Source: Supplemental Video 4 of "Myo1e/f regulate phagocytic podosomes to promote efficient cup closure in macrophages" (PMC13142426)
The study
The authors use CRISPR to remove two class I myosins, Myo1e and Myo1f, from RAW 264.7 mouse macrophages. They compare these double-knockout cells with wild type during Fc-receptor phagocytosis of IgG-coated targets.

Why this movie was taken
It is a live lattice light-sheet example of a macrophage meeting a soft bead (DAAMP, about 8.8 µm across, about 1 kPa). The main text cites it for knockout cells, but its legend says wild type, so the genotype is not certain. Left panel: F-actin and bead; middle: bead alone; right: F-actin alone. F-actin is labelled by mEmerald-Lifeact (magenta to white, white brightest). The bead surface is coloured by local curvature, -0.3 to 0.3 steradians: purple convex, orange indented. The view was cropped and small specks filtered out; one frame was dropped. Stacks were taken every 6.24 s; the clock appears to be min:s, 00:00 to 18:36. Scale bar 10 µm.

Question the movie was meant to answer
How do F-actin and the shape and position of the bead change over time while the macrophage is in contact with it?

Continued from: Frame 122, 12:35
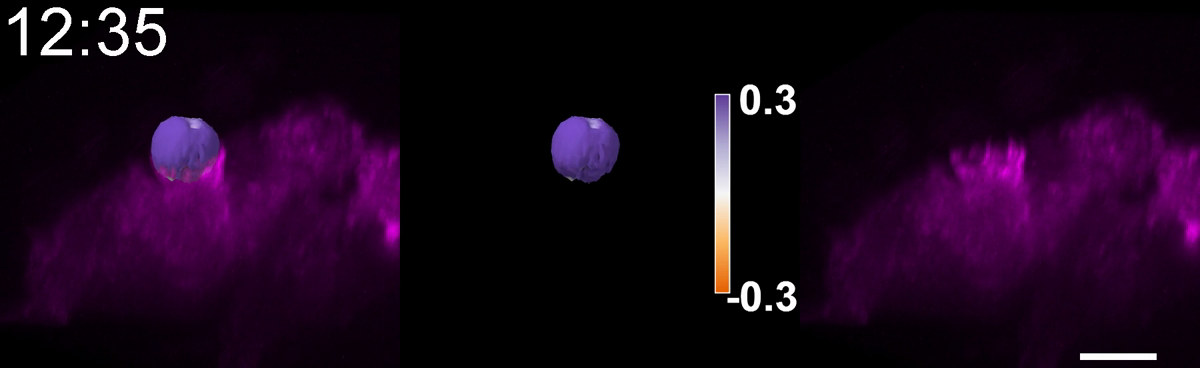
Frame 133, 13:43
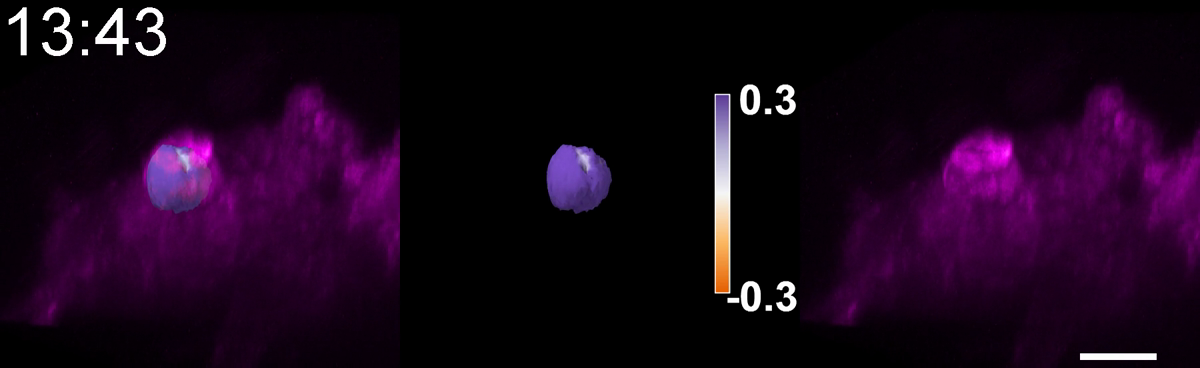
The macrophage's third cup is succeeding where the first two stalled: its rim passes the bead's widest part and reaches the outer pole, so engulfment is close to completion. The Lifeact-labelled collar forms a compact band near mid-bead by 13:00, climbs over the outer half by 13:31, and arches over the pole by 13:43, brightest on the lobe-facing side. Fainter actin remains around the cell-facing part, which fits Arp2/3 assembly at the rim with turnover behind it. This advancing cup is much dimmer than the two contracted bands, although the rest of the cortex has hardly dimmed since, so it carries less concentrated F-actin.

The bead meanwhile sinks about 4 µm toward the cell. It narrows by nearly 1 µm around 13:18–13:31, then partly recovers, without the deep waist of earlier attempts. In a model from similar beads, ring forces point inward once the rim is past halfway (PMC8585483), which probably explains the reversal.

The lengthwise furrow persists, but it was there before the cup reached it, so it is not good evidence of uneven loading. Deep basal pits at 13:06 and 13:31 come and go, so pushing or reconstruction error is possible. Membrane is unlabelled, so sealing is unproven.

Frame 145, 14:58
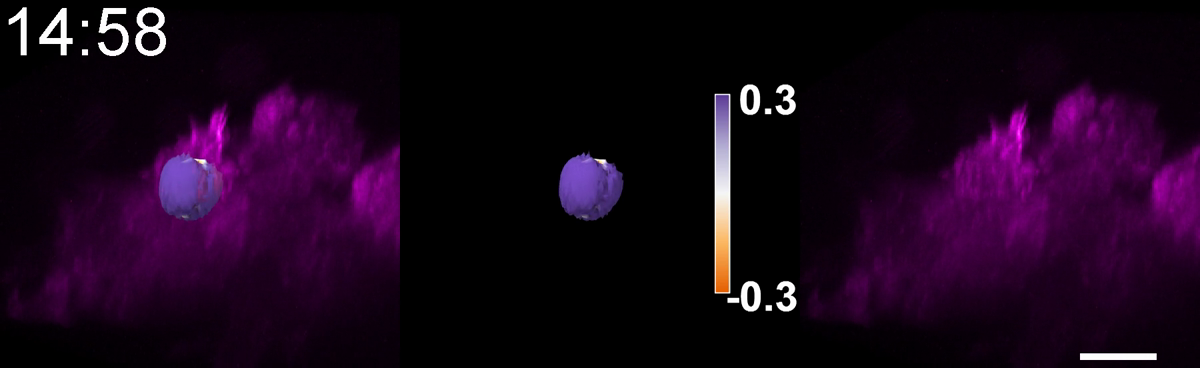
The macrophage appears to be closing its third cup over the bead and then dismantling the closure actin. The Lifeact-labelled arch gathers into a dense plug just beyond the outer pole, peaking at 14:08. Beneath it the pole becomes flattened and, at 13:56–14:02, concave. Unlike earlier polar dents, this one lies under strong actin, so a converging rim is probably pressing there through Arp2/3-driven protrusion. In other work myosin II is needed mainly at this closing step (PMC8585483).

The bead sinks about 1 µm by 13:56 and then holds its depth, with no third expulsion. The plug dims sharply by 14:21 and spreads into a thin ruffle with spikes reaching about 5 µm beyond the bead, probably leftover cup edges or filopodia. By 14:58 only patchy actin remains nearby, which fits the disassembly that follows closure elsewhere. Retained position supports engulfment, but without a membrane marker sealing remains unproven.

The lengthwise furrow stays and varies from one time point to the next. Pits within it near the base at 14:27–14:33 and near the pole at 14:39 are brief and without matching bright actin, so reconstruction error is possible and they say little about load.

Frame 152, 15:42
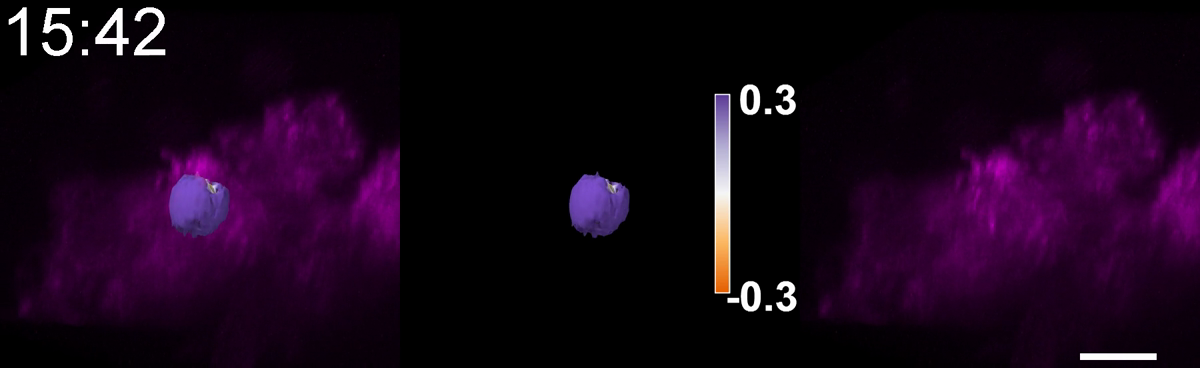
The macrophage is drawing the bead deeper into its body after the apparent closure, while the leftover cup edge is resorbed. The bead sinks steadily by about 2.5 µm and shifts about 1 µm toward the larger lobe. The lobe and the cell's base drop only about 0.8 µm, so settling of the whole cell explains a minority of the sinking, though much of the sideways shift is shared with the lobe. Inward cortical flow or motor-driven transport of a new phagosome could supply the rest.

The actin spikes beyond the outer pole shorten, and a low, uneven Lifeact-labelled tuft remains. It brightens briefly around 15:23–15:29, then fades without rebuilding a tight ring, so a fourth squeeze is not starting. Retraction of the spikes fits disassembly outpacing new polymerization.

The bead's outline shrinks by roughly a tenth in area as it sinks, mostly after 15:23, with no tight actin band to account for it. Compression inside the cell is possible, as is weaker bead signal at depth. A dent near the lobe-facing shoulder comes and goes, so residual pressing or reconstruction error could explain it. Deepening strengthens the case for engulfment; sealing is still unproven.

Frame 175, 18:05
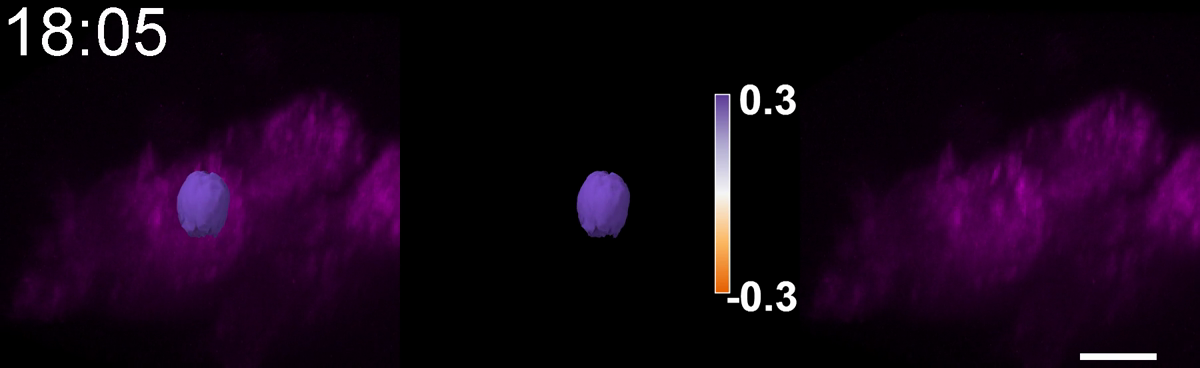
The macrophage is finishing the clean-up of its closure site and holding the bead inside its outline, with no sign of a third expulsion. The last Lifeact-labelled tuft condenses to a small bright spot at the outer pole by 16:07 and is gone by 16:32, while the bead dips about 1 µm, then returns to its earlier depth. Inward transport has therefore stalled or was partly settling of the cell.

The dent near the lobe-facing shoulder alternates between a concave pit (16:13, 16:32, 16:50) and a pale notch, weakens by 17:40, is faintly back at 17:59 and is smooth by 18:05. A slowly relaxing imprint of closure would not flicker like this or deepen after the actin has gone, so reconstruction error is at least as likely.

The bead ends about 1 µm narrower with little change in length, so side compression, rotation or fading signal at depth is possible. From about 16:50 a dim, rounded, patchy actin zone lies around it. At roughly 16 µm across it is about twice the bead's width, so it is more likely ruffled cell cortex than a coat hugging a phagosome. The bead's stable position favours engulfment; sealing remains unproven.

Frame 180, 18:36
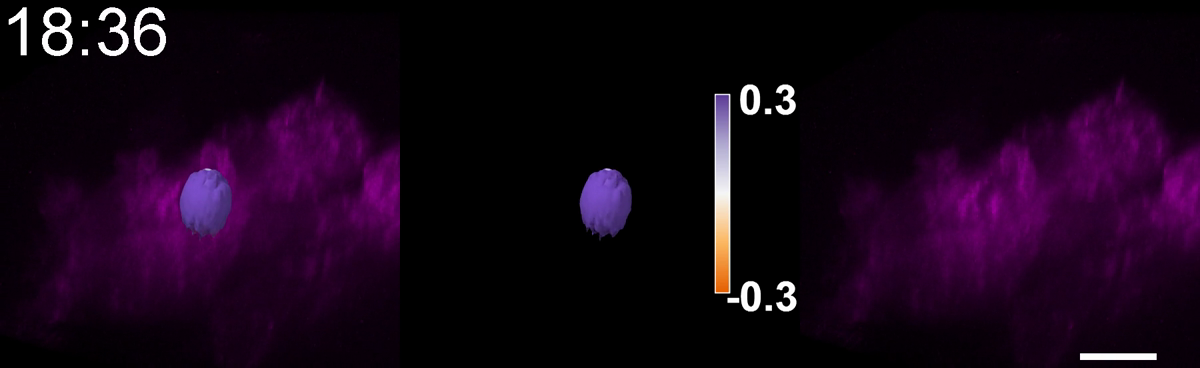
The macrophage keeps the bead in place while its cortex returns to ordinary ruffling, with no new cup or squeeze. The bead shifts by less than about 1 µm and keeps its size. The rounded, patchy zone of Lifeact-labelled F-actin around it loses its outline by 18:36. Because it was much wider than the bead, this fits ruffling cortex better than loss of a phagosome coat.

One or two small actin foci brighten over the bead's cell-facing half at 18:12–18:24, then fade. They could be brief Arp2/3-driven bursts on the phagosome or cortical puncta in front of it; no dent accompanies them. Low, broad ruffles rise beside the outer pole, but they do not converge into a plug as at closure. Pale notches at the pole come and go within single time points, so reconstruction error is likely.

Overall, two mid-bead squeezes ended in expulsion, whereas the third cup passed the equator and retained the bead. Engulfment is therefore likely, but sealing remains unproven, and one cell of uncertain genotype cannot show what Myo1e/f do.

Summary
Fc receptors on the macrophage bind IgG on a soft bead, and branched actin, probably built by Arp2/3, forms a cup whose forces deform it. At 00:00 F-actin is a compact patch at the contact. It disperses, reforms as a ring by 01:33–01:58 and becomes a wide collar by 03:00. A lasting groove appears from about 04:22–04:47. From about 05:18 the ring tightens like a purse string, pinching the bead into two lobes by 07:04, and the bead pops out and rounds up by 07:48. A second collar closes by 08:56, makes a waist by 09:34 and loses the bead by 11:38. Each time the bead moves back toward the cell, so it probably stayed tethered. The third, dimmer cup passes the widest part and arches over the outer pole by 13:43, gathers into an actin plug at 14:08, then disassembles. The bead sinks deeper and stays until 18:36. Engulfment is likely, and the authors' legend calls it successful, though sealing is not shown directly.

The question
The movie answers this clearly for the main shape changes, but only partly for force and final outcome. F-actin goes from patch to ring to contracted band, re-forms a ring and band, then makes a polar arch and plug before fading (00:00, 03:38, 07:04, 10:48, 13:43, 14:08, 18:36). The bead is nearly round until the groove at 04:22–05:24. Its deep waists lie under the actin bands (07:04, 10:48), and it recoils after release (07:48, 11:38), less completely the second time. It moves outward during both expulsions, then inward during the third attempt. Brief pits, the lengthwise furrow, late bead shrinkage and sealing remain uncertain. The legend says wild type but the text implies knockout, so one cell cannot show what Myo1e/f do.

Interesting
1. The second squeeze came after a shorter delay: a clear waist formed just over a minute after the new collar appeared, against minutes before the first lasting groove. Yet both rings tightened at the same pace, from about 9.6 to 6 µm in about 40 s. Active receptors or signalling may shorten the wait without speeding contraction. Timing is clear, cause is a guess; test by timing repeated attempts in many cells with a PI3K or Syk activity reporter.

2. Where actin tightens may matter more than how much there is. Two intense bands gripping the bead with most of it outside ended in expulsion, while a much dimmer cup that passed the equator retained it. A model from similar beads predicts this: ring force points outward before half engulfment and inward after (PMC8585483). A mid-bead squeeze need not fail, though: in the paper's movie labelled wild type (Video 3), a bright ring pinches a bead in two at 06:20 and then closes over it. I am moderately confident, from three attempts. Test by imaging membrane and myosin II, varying bead stiffness and acutely inhibiting myosin II.

3. The retained bead looks about 3 µm narrower in this view than at 00:00. Part of the loss precedes engulfment, since the bead is only about 9 µm across after the second release. In Video 3 the retained bead also looks smaller while two outside beads keep their size, so general bleaching is a poor explanation there. Compression or slow re-swelling of the gel is possible, but so is signal loss deep in the cell or rotation. Confidence is low; test with 3D bead volume and a second bead dye.

